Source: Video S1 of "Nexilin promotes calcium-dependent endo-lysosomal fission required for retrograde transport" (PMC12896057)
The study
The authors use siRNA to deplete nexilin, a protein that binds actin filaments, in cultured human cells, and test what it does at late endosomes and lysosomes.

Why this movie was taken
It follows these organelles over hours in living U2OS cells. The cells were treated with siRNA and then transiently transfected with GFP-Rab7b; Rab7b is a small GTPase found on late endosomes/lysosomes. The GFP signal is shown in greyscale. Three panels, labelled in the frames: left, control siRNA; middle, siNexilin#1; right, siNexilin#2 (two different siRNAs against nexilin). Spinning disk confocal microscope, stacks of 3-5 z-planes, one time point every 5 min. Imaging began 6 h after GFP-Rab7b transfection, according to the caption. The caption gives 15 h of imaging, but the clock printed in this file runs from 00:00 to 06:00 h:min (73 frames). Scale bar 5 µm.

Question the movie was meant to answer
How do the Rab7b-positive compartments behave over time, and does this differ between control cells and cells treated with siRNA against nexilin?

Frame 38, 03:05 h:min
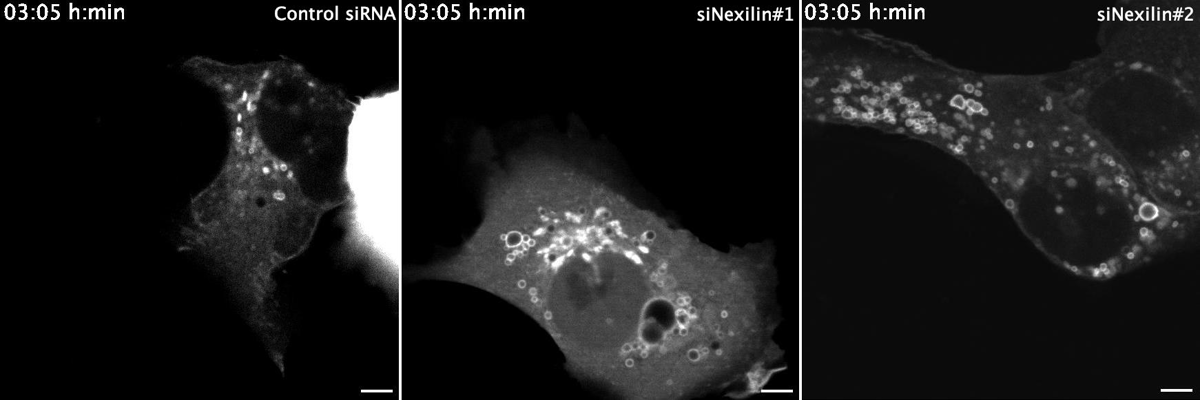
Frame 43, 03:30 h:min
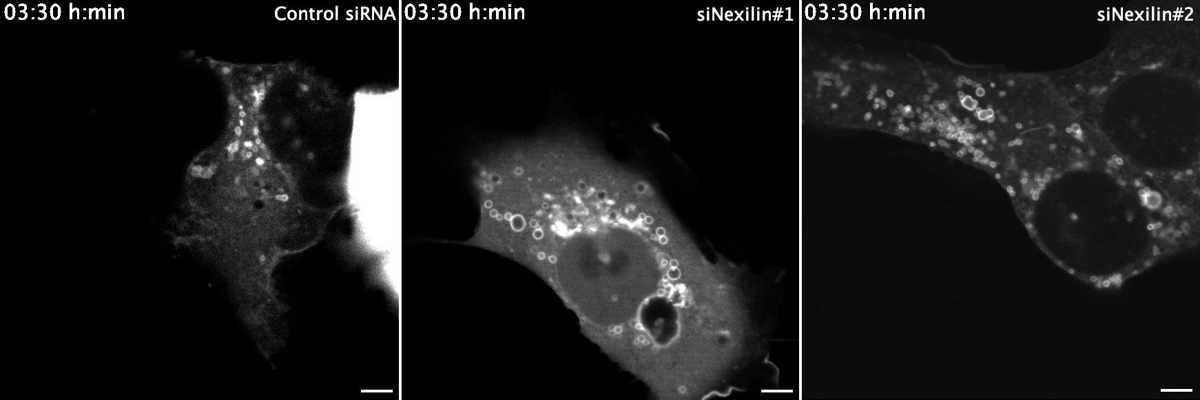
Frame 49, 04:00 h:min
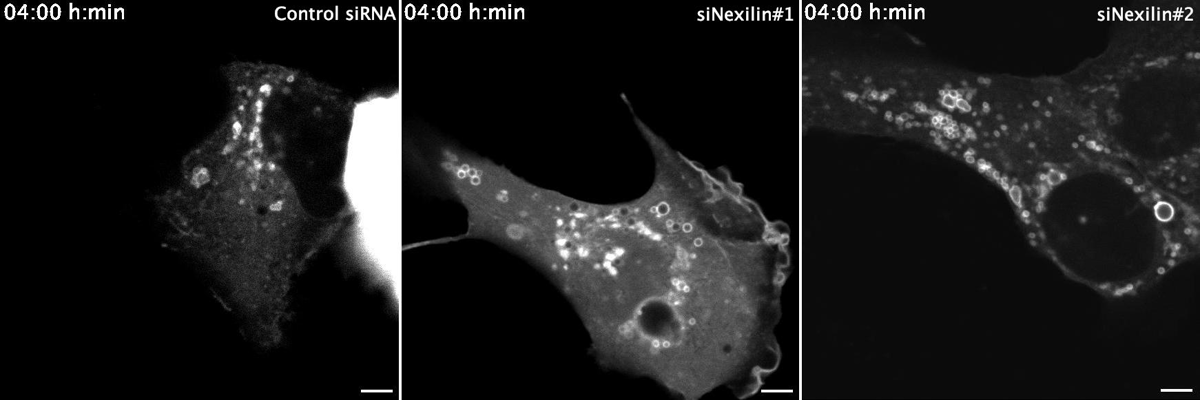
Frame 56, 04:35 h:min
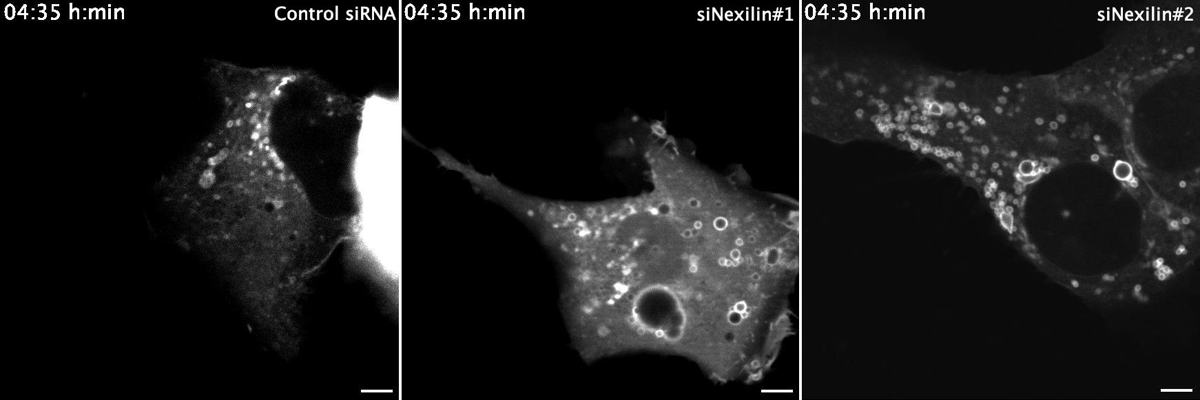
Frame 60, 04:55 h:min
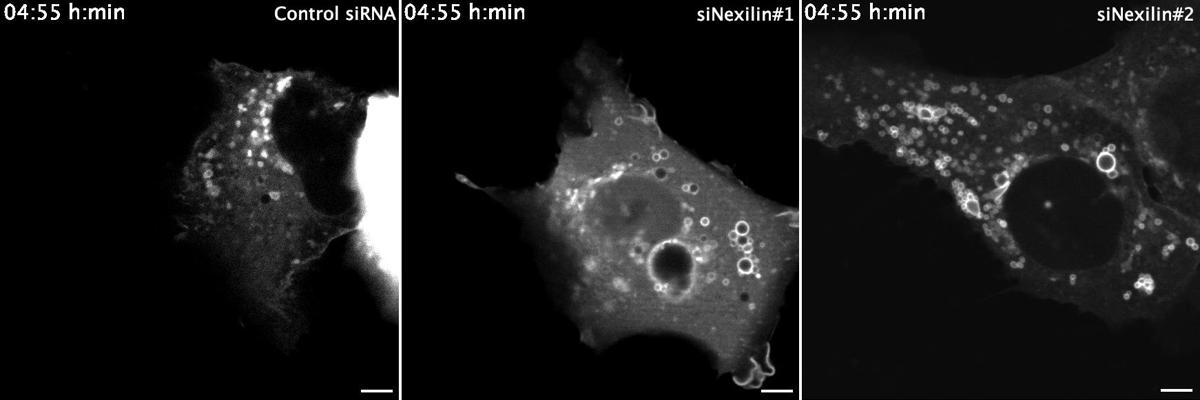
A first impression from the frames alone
Merger of two large vacuoles seems to pass through a long-lived partition or internal membrane inclusion. Seen: a grey-lumen compartment contacts the dark vacuole. At 03:05 its lumen is darker but a curved boundary remains; from 03:15 to 03:55 a grey body lies inside one outline; from 04:05 to 05:35 a side lobe is evident; by 05:45 there is one nearly clear lumen. Known: in yeast, vacuole fusion around the edge of the contact zone can push the boundary membrane into the lumen as a fragment. Inference: something similar could occur here, or a partition could persist because final opening is slow. Either would be notable in mammalian late endosomes over more than 2 h. A separate compartment rotating over or into the vacuole would look similar.

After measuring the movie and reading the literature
Two vacuoles join but keep an internal divider
In one event in one nexilin-depleted cell, two large late-endosome vacuoles came to share one outline within about 10 to 15 minutes, but a piece as bright as cytoplasm and about 3 µm long stayed inside for 40 minutes, turning with the vacuole and bridged to its wall; without depth or dye data we cannot tell a leftover divider from a fold or an overlapping compartment.

The two tests that would decide this, exchange of lumenal dye and depth, cannot be run on this file, and the case is one event in one cell.

The sequence itself is in the pixels. A dark vacuole 5.9 µm wide docks beside a grey one of 4.3 µm, both with complete Rab7b rims (frames 34-36). At frame 37 the contact rim falls to about half of the grey ring's outer rim while the grey lumen stays grey. Five minutes later that lumen drops from 72 to 32, and by frame 39 one outline surrounds both. Panel sharpness does not change. The area first fits a volume-conserving merger, but later dips and grows, so it is weak support.

Inside the outline a body about 3 µm long remains for 40 min, 9 of 9 frames, as bright as cytosol rather than as a Rab7b rim. A path brighter than the surrounding lumen joins it to the wall in 10 of 10 frames (39-48), although blur may contribute. It turns with the vacuole, but after removing the common drift the agreement is modest (r = 0.77, n = 8). It then gives way to a wedge beside a side lobe. An attached remnant or fold at the old contact fits this better than a free fragment of the yeast kind.

The first reader's longer claim, one partition for more than 2 h, is not established. A second lumen is detected in 1 of 9 frames 39-47 and in 15 of 20 frames 49-68, with faint ridges and sometimes two pockets (4 of 20). The lobe loses its own minimum at frame 69 and clears by frame 71. A second absorption event, or a compartment at another level, remains possible.

The paper shows this vacuole in Fig. S6 and apparently Fig. S5E, with the pair and the lobe but without comment; its text says that compartments continued to fuse and fission fell. Figs 2, 5, 6 and S2 show no such body.

The nearest paper opened reports mouse late-endosome fusion lasting seconds to a few minutes. Yeast vacuoles internalise their boundary, and mammalian hemifused pairs are far smaller. What remains new is a single micrometre-scale merger with a wall-bridged body lasting 40 min. Cause, membrane identity and any role of nexilin are untested. The original 3-5 plane stacks should be examined first.

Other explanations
Separate compartment over, under or pressed into the big vacuole, without true opening (about 24%). For: no depth axis, grey lumen, blurred lobe, late second clearing, unstable area, modest detrended co-rotation. Against: contact rim fades in frame 37 rather than overlaying brightly; lobe darkens in one frame without a panel-wide focus change.
Two successive events (about 12%): merger at frames 37-39, then docking and absorption of other small vacuoles at 49-69. For: two minima in 4 of 20 frames, docked rings, abrupt loss at 69. Against: gradual passage from body to wedge in frames 47-50.
Free boundary-membrane fragment as in yeast (about 7%, lowered). For: Rab7b-poor contact, curved body near the former boundary. Against: bridge to the wall in 10 of 10 frames, cytosol-like brightness.
Content already inside the grey partner (about 7%). For: granular probable precursor in frames 25-28. Against: smooth grey lumen in frames 34-36.
Display or splice artefact (about 2%): adjacent-frame correlations 0.885-0.938, no repeated frame in 34-50.

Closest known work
Nearest: PMC11498936 (opened, passages). Same: live fusion of huge mammalian late endosomes, with fast and slow modes and a neck model. Differs: homotypic fusion gives one sphere in about 20-50 s and slow 'bridge' fusion takes 90-250 s; no long-lived internal body in the passages read. Left as new: one non-round merged vacuole with a wall-bridged body for 40 min. It also restates yeast vertex fusion (Wang et al. 2002, not opened).
PMC6299085 (opened, passages): yeast boundary membrane becomes an intralumenal fragment; for humans the authors only speculate. Differs: here the body is bridged to the wall and cytosol-like.
PMC12085569 (opened, passages): long-lived hemifused vesicles in mammalian cells. Differs: diaphragms about 160 nm, organelles under 400 nm, static tomograms.
PMC8610251 (abstract only): lysosome coalescence under PIKfyve inhibition; no partition in the abstract.
Searches 12-14, 21-23, 28, 34, 35 gave no live micrometre-scale match in titles and openings; this is a limited open-access search.

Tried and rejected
Rejected: size as sole cause of the grey lumen; panel-wide focus jump at frames 37-39; passing small vesicle as the body (no ring, same size and bridge in 9 of 9 frames). Weakened by later checks: co-rotation (0.99 to 0.77 after removing drift); area conservation (dip to 24.8 µm² at frame 50); my first wording 'often two pockets' (automatic count 4 of 20). My earlier '4 px from wall' argument was only my cut-off; the path test in a check replaces it. The basin measure misses the lobe in 5 of 20 frames 49-68, so it cannot prove an unbroken partition. No comparable body seen in siNexilin#2 by eye; no blind count was made.

